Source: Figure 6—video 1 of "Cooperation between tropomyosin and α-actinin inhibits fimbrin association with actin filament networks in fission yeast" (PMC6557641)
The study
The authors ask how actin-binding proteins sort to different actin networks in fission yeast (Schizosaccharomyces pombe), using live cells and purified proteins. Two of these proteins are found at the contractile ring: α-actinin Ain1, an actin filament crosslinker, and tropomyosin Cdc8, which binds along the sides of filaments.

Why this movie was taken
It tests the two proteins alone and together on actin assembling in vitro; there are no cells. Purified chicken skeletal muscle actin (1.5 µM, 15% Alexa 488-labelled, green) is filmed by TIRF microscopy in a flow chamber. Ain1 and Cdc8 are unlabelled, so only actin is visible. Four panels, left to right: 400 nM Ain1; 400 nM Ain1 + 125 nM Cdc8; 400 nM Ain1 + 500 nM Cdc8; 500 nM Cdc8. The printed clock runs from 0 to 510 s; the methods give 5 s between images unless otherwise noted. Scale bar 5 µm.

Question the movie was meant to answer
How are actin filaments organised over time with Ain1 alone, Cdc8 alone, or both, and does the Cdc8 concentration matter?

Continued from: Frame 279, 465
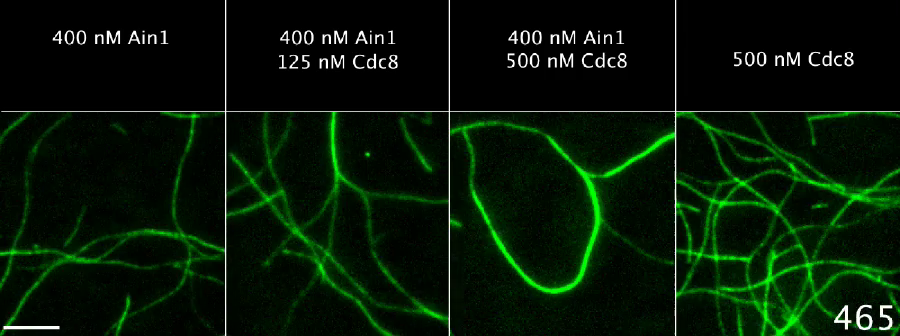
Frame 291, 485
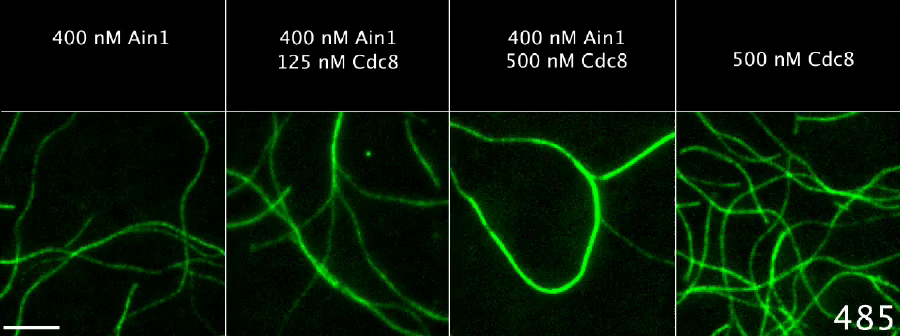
Ain1 at high Cdc8 holds the aligned junction but probably not the steep contact. By 475 the curved pair's arm has swung outward so that its thin far end lies beyond the field, and at 485 the arm and the upper filament leave the field a few micrometres apart. The loop closure I noted at 465 was therefore probably only overlap, though the end itself is out of view. The three-way junction and both thick pairs stay closed throughout, as expected if parallel overlap lets many bridges engage.

At low Cdc8, the left-hand strands that had fallen apart at 465 zip into a smooth, bright stretch by 475 that holds to 485. Meanwhile, the arm that had switched to the right-hand branch swings off it by 470, so that exchange was brief.

With Ain1 alone, two strands cross and run close together, but keep opening toward one end. With Cdc8 alone, two filaments separate at 480 align by 485 into a bright stretch of about 4–5 µm, and several stay converged farther up. Crowding can probably explain both, but the new overlap's persistence is untested.

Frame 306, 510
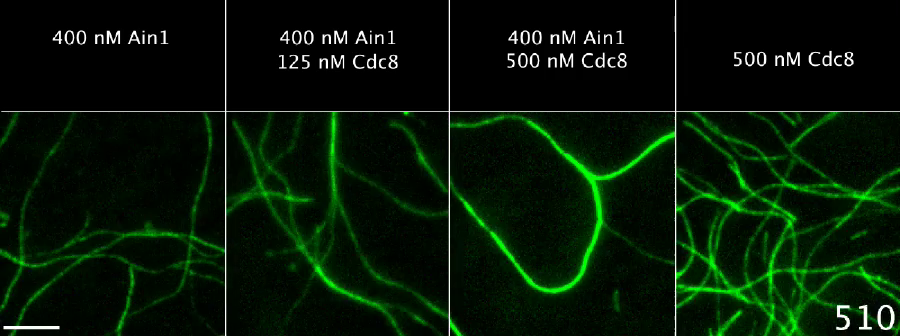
Ain1 with high Cdc8 keeps its bundled network to the end. Both thick pairs remain closed, and their three-way junction opens into a small gap at 505 but is shut again by 510. Its bridges therefore still turn over, probably with enough neighbours engaged to recapture a strand.

At low Cdc8, the left-hand strands zipped at 485 loosen into loops by 500 and fan out at 505. By 510 their lower part is a compact, bright curve, while the upper stem never opens. With Ain1 alone, two long strands cross and open loops, regaining only a short bright overlap.

With Cdc8 alone, the overlap left untested at 485 splays at its top by 490 and thins by 500, so it was probably chance contact, although a shallow convergence elsewhere persists.

Overall, Cdc8 does not exclude Ain1 but appears to stabilise its bundles in a concentration-dependent way. Whether it strengthens Ain1 binding or stiffens filaments is unresolved here, with few bundles and both proteins unlabelled.

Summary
Purified actin polymerises into flexible filaments that swing into contact. Where neighbours align, Ain1 can probably bridge them, each bridge holding the strands close enough for the next to form. At clock 0 all mixtures hold a few mostly separate filaments, and by 70 these have lengthened in every mixture. With both proteins at high Cdc8, filaments join side by side by 105–110 and their thick part never opens afterwards. It carries about 2.5–3 times the signal of its thin ends, so it may hold more than two filaments. A second pair forms by 330 and holds. From 440 to 455 these bundles join a single filament, making the smooth, thick three-way network still present at 510 after a small gap at 505. At low Cdc8, an upper stem stays zipped late in the movie while strands below it fork, close and swap partners. With Ain1 alone, bundles form, most persistently from 370 to 395, then splay, leaving mostly crossings by 510. With Cdc8 alone, filaments become a dense mesh of crossings and passing overlaps, with one recurring shallow convergence.

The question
The movie partly answers it. Ain1 alone makes loose, reversible bundles (245, 370–395, opened by 425). Cdc8 alone gives crossing filaments without comparable lasting thick bundles (245, 425, 510). Together, the proteins make more stable bundles, and concentration matters: at 125 nM Cdc8, zipped stretches coexist with fraying strands (245, 355, 510), whereas at 500 nM bundles stay closed and merge (245, 355, 510). Cdc8 therefore does not exclude Ain1 here and appears to help it bundle. Another movie of this study, with labelled Cdc8 at 2.5 µM, shows Cdc8 staying along Ain1 bundles while it fades from fimbrin bundles. The contrast is clear, but it rests on one field and few bundles per condition. With both proteins unlabelled, this movie cannot show their binding or the mechanism. Alone, labelled Cdc8 was not seen to bind similar actin below 1 µM (PMC5404920), so Ain1 bundling may also help Cdc8 to bind, which is a guess.

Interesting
1. Steep touches usually part, but one that stayed put became a zipped junction (high Cdc8: parted by 400, crossing from 405 to 435, aligned by 440, held to 510). Ain1 may hold a crossing weakly, then need parallel overlap to engage enough bridges. Moderately sure; test by scoring contact angle, filament polarity and lifetime across many encounters.

2. The first high-Cdc8 bundle's bright overlap spreads round the curve at about 0.04 µm/s from 155 to 305, close to the expected elongation rate, while its end-to-end length grows only from about 16 to 18 µm. The overlap also extends at its other end. This suggests oppositely oriented filaments growing past each other and being bridged as they grow; α-actinin crosslinks antiparallel filaments in muscle Z-discs (PMC8054911). Growth rather than sliding is fairly likely, polarity a guess; mark barbed ends within bundles.

3. By 510, Cdc8 alone shows about 3.5 times the visible line length of both proteins at high Cdc8, but only about 1.5 times the actin signal, so bundling probably hides filaments in the mixture. It hardly explains Ain1 alone, with about a third of the Cdc8-alone signal, so Ain1 might alter nucleation or surface capture. Low confidence, because field choice, display scaling and saturation could contribute; count filaments over replicate fields, and compare bulk pyrene-actin assembly.

